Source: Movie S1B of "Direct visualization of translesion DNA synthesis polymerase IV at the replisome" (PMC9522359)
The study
The authors rebuild the E. coli replication machinery (replisome) from purified proteins in a flow cell, with no cells present, and ask whether the translesion polymerase Pol IV, added while replisomes assemble, affects replication of undamaged DNA.

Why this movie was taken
It is the control reaction without Pol IV, cropped to one analysed molecule. Tailed circular DNA templates are anchored to the glass by biotin-streptavidin. Replisomes are assembled with one nucleotide missing, unbound proteins are washed out, and a start solution with all nucleotides is flowed in at 1,250 µl/h. SYTOX Orange stains double-stranded DNA, shown here in grey; the circular template appears as a bright spot. Imaging is by TIRF microscopy, in a single panel. The printed clock, apparently in seconds, runs from 0.0 to 368.1. Scale bar 5 µm, equal to 17.5 kb of double-stranded DNA at this flow.

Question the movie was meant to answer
Does the stained DNA of a single molecule change in length over time without Pol IV, and if so when and how fast?

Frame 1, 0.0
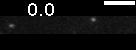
Each bright spot is probably a single tailed circular DNA template, held to the glass by its biotinylated tail and stained by SYTOX Orange. In the well-characterised E. coli replisome, DnaB helicase encircles the lagging-strand template and unwinds the fork, while Pol III holoenzyme, held by β clamps, copies the circle continuously. Each lap displaces more of the tail. SSB coats this single strand, primase primes it, and Pol III fills it in as Okazaki fragments. The growing product is therefore double-stranded, stainable and stretched by flow, with the circle riding at its downstream end. Tail length then reports DNA made, at about 3.5 kb per µm, although single-stranded stretches would stain poorly and be undercounted.

This control asks how preassembled replisomes start and elongate without Pol IV, so that any effect of adding it can be judged.

At clock 0.0 neither of the two molecules in view has a detectable product: both are compact spots under about 1 µm across, with no line of stained DNA between or beyond them. That fits replisomes held by the missing nucleotide, or only just supplied with it, but a template lacking an active replisome would look the same. A tail shorter than a kilobase or two would be hidden within the blurred spot.

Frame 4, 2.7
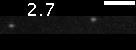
Neither template has visibly elongated in these 2.7 s. Both DNA spots stay compact and in place, with no stained line emerging, and their slight changes in brightness and shape are no larger than the flicker between neighbouring frames.

The interval is too short to say much more. In other in vitro work, E. coli replisomes run at several hundred base pairs per second, so one at full speed from clock 0.0 would add about 1 to 2 kb, or roughly 0.3 to 0.5 µm of stretched duplex. A circle carried that far downstream should have shifted slightly, which makes immediate full-speed synthesis less likely. It is not excluded, because a very short tail may stretch poorly and freshly displaced single strand stains weakly until Okazaki fragments fill it in. Probably the missing nucleotide has not yet arrived, or these replisomes have not started; inactive templates remain equally possible.

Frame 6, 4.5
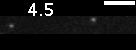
Neither template has made detectable product by clock 4.5: both stained circles stay compact and hold position to within about 0.1 to 0.2 µm, and no line of duplex trails from either.

This strengthens the case against full-speed synthesis from clock 0.0. At the several hundred base pairs per second known from other in vitro work, a replisome would by now have added roughly 2 to 3 kb, enough to carry its circle about 0.6 to 0.9 µm downstream if the tail were filled in and stretched. Slow synthesis, or a short tail still largely single-stranded, could remain hidden.

The wait probably reflects nucleotides still travelling through the flow cell, or assembled replisomes that have not yet resumed. Clock zero need not be the moment nucleotides reach the DNA, so this lag cannot yet be read as a property of the replisome, and either template may simply be inactive.

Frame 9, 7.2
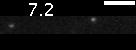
Neither template has made detectable product by clock 7.2. The stained DNA of both molecules stays where it was, to within less than 0.1 µm, with no duplex line between a circle and its anchor. The left molecule's spot looks a little dimmer, but its centre has not advanced, its width is unchanged and its brightness stays within frame-to-frame flicker, so I would not call it a start.

The delay is now informative: a replisome running at several hundred base pairs per second since clock 0.0 would have made roughly 3 to 5 kb, moving its circle about 1 µm or more once the tail was filled in. Sustained full-speed synthesis from the outset is therefore unlikely in either molecule. Late nucleotide arrival, a replisome yet to resume and an inactive template still cannot be told apart.

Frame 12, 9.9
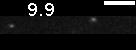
Neither template shows detectable replication by clock 9.9. Both stained circles stay within about 0.1 µm of their earlier positions, with no duplex line behind them. The left molecule is as compact as it was at the outset, so nothing that could have been a short tail has built up. The right molecule has a faint smear on one side, but its spot is no wider than in earlier frames, so I would not call it a tail.

A shift under 0.1 µm in 2.7 s corresponds to less than about 350 bp, or roughly 130 bp/s, if the product were filled in and fully stretched. That is well below the several hundred base pairs per second known from other work, though a short or single-stranded tail could hide some synthesis. The replisomes are probably still waiting for nucleotides or have not resumed, and either template may be inactive.

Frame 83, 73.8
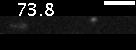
The left molecule has started replicating, after a wait of almost 50 s. Its circle holds within about 0.1 µm of its first position until clock 45, is 0.2 µm downstream by 50 and about 0.8 µm by 60, and at 73.8 rides about 2 µm out, trailing a faint duplex tail back to the anchor. That is about 7 kb of product, so Okazaki synthesis has filled in enough displaced strand to stain and stretch. The right template stays compact and in place, so flow or stage drift cannot explain the growth; it probably lacks an active replisome or has not yet started.

Extension builds from about 170 bp/s between 50 and 60 to about 350 bp/s between 63.9 and 73.8, within the range known for E. coli replisomes. A slow first stage could be real, but a short tail is also poorly stretched and may still be partly single-stranded. The wait could reflect nucleotide delivery or a replisome slow to resume. Both molecules blur and dim together around 66.6, suggesting defocus, so the tail's faintness should not be read as DNA loss or poor fill-in.

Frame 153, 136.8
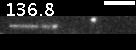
The left replisome has kept replicating, carrying its circle about 5 µm farther downstream since clock 73.8. This adds roughly 18 kb at an average of about 280 bp/s, without Pol IV, for a total near 25 kb. Progress is uneven: about 200 to 300 bp/s up to 123, almost none until 131.4, then about 0.8 µm more by 135.9. A pause is plausible, since reconstituted E. coli replisomes pause spontaneously for several seconds [PMC13276069], but the DNA is out of focus from 125 to 128, so its length is less certain there.

The product is mostly double-stranded, but a weakly stained stretch appears just behind the circle between about 110 and 117. It then stays 4.4 to 4.8 µm from the anchor at roughly a third to a half of the neighbouring signal while the circle moves on. It is therefore part of the product, most likely an SSB-coated gap where an Okazaki fragment is missing or unfinished. All DNA and the background double in brightness within about 1 s near 106, so illumination or display changed, and the brighter tail is not evidence of fill-in. The right template still shows no product.

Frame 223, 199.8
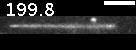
The left replisome has sped up on average. Since clock 136.8 its circle has moved about 9 µm farther downstream, adding roughly 31 kb at about 500 bp/s, for close to 57 kb in total. Both strands can therefore be copied at length without Pol IV. The advance comes in phases: about 380 bp/s from 145 to 162, 800 bp/s to 180, then 250 bp/s to 195.

Lagging-strand fill-in probably shapes this pattern. From about 145 a second weak stretch trails 1 to 1.5 µm behind the circle, fading between 163 and 173 as extension is fastest. Single strand that stretches poorly may have been converted to extended duplex, so the apparent burst could exceed the fork's own speed; a faster fork is also possible.

The older weak stretch near 5 µm, about a third as bright as its neighbours until 183, recovers to about 0.7 by 187 and mostly stays there. The replisome's neighbouring DNA does not brighten with it, so this looks like an Okazaki gap largely filled far behind the fork, leaving a shallow dip.

The end then gains about 0.6 µm within a second near 197, too abrupt for synthesis alone, and keeps it. Released slack, a lagging-strand loop or DNA freed from the glass could do this. The right template remains unextended.

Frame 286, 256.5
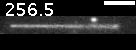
The left replisome has stopped making detectable DNA. Since clock 199.8 its circle has moved only about 0.5 µm farther downstream, or roughly 1.7 kb, nearly all of it before about 215. From 215 to 256.5 the fitted advance is about 5 bp/s, no more than the jitter of the end, whereas the earlier average of about 500 bp/s would have carried it some 6 µm. The product is now close to 59 kb.

Synthesis therefore probably ended between about 200 and 215. The last small gain could be residual synthesis, late gap filling or the DNA settling into the flow. Helicase or polymerase loss is plausible, since the wash removed unbound replacements, but a long pause also fits. The intact tail and its free end still riding far downstream argue against DNA breakage.

A weak stretch about 12 µm from the anchor is present through the whole interval, at roughly 0.7 of the neighbouring signal in most frames. Its fixed place along the DNA favours an unfilled Okazaki gap, smaller than the blur, over local motion. The dip near 5 µm is shallower, at about 0.8. The right template remains unextended.

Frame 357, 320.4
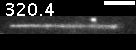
The left replisome has made no detectable DNA since clock 256.5. Its product remains about 17 µm long, near 59 kb. The free end jitters by a few tenths of a µm without net advance. At about 500 bp/s it would have added some 32 kb, carrying the circle 9 µm farther. Net synthesis was probably below about 10 bp/s, which makes slow continued synthesis unlikely.

The lasting arrest favours termination over a brief pause. After the wash, a lost helicase or polymerase could not readily be replaced; a stably stalled replisome or photodamage is also possible. The DNA remains anchored and extended, with no sign of breakage. Its free end alternates between compact and diffuse, fitting thermal motion of the tethered circle.

The weak stretch near 12 µm persists, still at about 0.7 of its neighbours in nearly all frames. If it is an Okazaki gap, it has stayed open for the minute since the fork stopped, perhaps because no primer or free polymerase serves it. The right template remains unextended.

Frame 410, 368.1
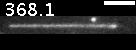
The left replisome has made no detectable DNA since clock 320.4, and its product ends the movie about 17 µm long, near 59 kb. The free end briefly reaches about 0.3 µm farther at 360.9 and then returns, as expected of a tethered circle moving thermally in flow. No net gain since 256.5 limits synthesis to roughly 10 bp/s, so an arrest of almost two minutes makes termination likelier still, probably through loss of a helicase or polymerase that the wash left irreplaceable. A permanently stalled replisome would look the same. Single E. coli replisomes elsewhere average about 86 kb when both strands are copied [PMC4041431], so one replisome could have made all of this.

The tail stains along its whole length, but not evenly: the weak stretch near 12 µm has become shallower, about 0.8 of its neighbours, and a similar dip remains near 5 µm. Most of the lagging strand is probably filled in, with small gaps possibly left at both places.

Without Pol IV, this molecule therefore started near 50 s, averaged about 380 bp/s to 199.8, then stopped. The right template never extended, so it was probably inactive.

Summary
The reconstituted replisome copies a tethered circle continuously and fills the displaced strand with Okazaki fragments, so flow-stretched duplex records synthesis. DnaB, Pol III and β-clamp activity is inferred from other work; only stained DNA is seen. Both templates stay compact for almost 50 s. The left replisome then starts, with about 7 kb made by 73.8 s, 25 kb by 136.8 s and 57 kb by 199.8 s. A weakly stained stretch, most likely an SSB-coated gap, forms near 5 µm at 110 to 117 s, stays in place as the fork moves on, and is largely filled at 183 to 187 s. A shallower one near 12 µm outlasts the fork. The product's end jumps about 0.6 µm near 197 s, and growth ends between about 200 and 215 s. Length then holds near 17 µm, about 59 kb, to 368.1 s. Probable termination, with washed-away proteins unavailable as replacements, fits this; a stable stall also would. The right template never extended. Illumination or display doubles near 106 s, so brightness across that step cannot report DNA filling.

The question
Yes, the DNA lengthens without Pol IV. The left molecule shows no extension to 45 s, starts near 50 s, is about 2 µm out at 73.8 s and near its final 17 µm by about 200 s. Extension averages about 380 bp/s from 50 to 199.8 s: roughly 280 bp/s between 73.8 and 136.8 s, then 500 bp/s. Reconstituted replisomes elsewhere average 430 bp/s [PMC13276069] or a median near 580 bp/s [PMC10123100]. From 215 to 368.1 s there is no further net gain.

The movie answers clearly for growth and arrest, but instantaneous fork speed is less certain because stretching and gap filling also change length. The companion whole-field movie contains this molecule. Other templates there begin anywhere from about 30 to 190 s, so the wait varies between templates and is not simply nucleotide arrival. One molecule cannot define the control population or show what Pol IV does.

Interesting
1. The end jumps near 197 s, just before net growth stops. Four already arrested molecules tracked in the companion field show no such jump, which argues against a flow pulse. Replisome disassembly might have released a lagging-strand loop, or the DNA might have freed itself from the glass. The jump is certain; its link to arrest is a guess. Labelling helicase and polymerase while tracking DNA would show whether either leaves then.

2. Extension is uneven: almost none from 123 to 131 s, about 800 bp/s from 162 to 180 s, then 250 bp/s. The fast phase coincides with the fading of a weak stretch just behind the circle, so delayed fill-in may add to the fork's own speed. I am confident of the phases, less of the cause. Labelled SSB at several flow rates could separate them.

3. The gap near 5 µm stays open for about 70 s and then fills within about 4 s, when the fork is some 10 µm ahead. A polymerase acting behind the fork could do this, as released polymerases do in the T7 system [PMC8085672]. The staining change is well supported; the mechanism is a guess. Labelled SSB should leave, and labelled Pol III arrive, at that moment.

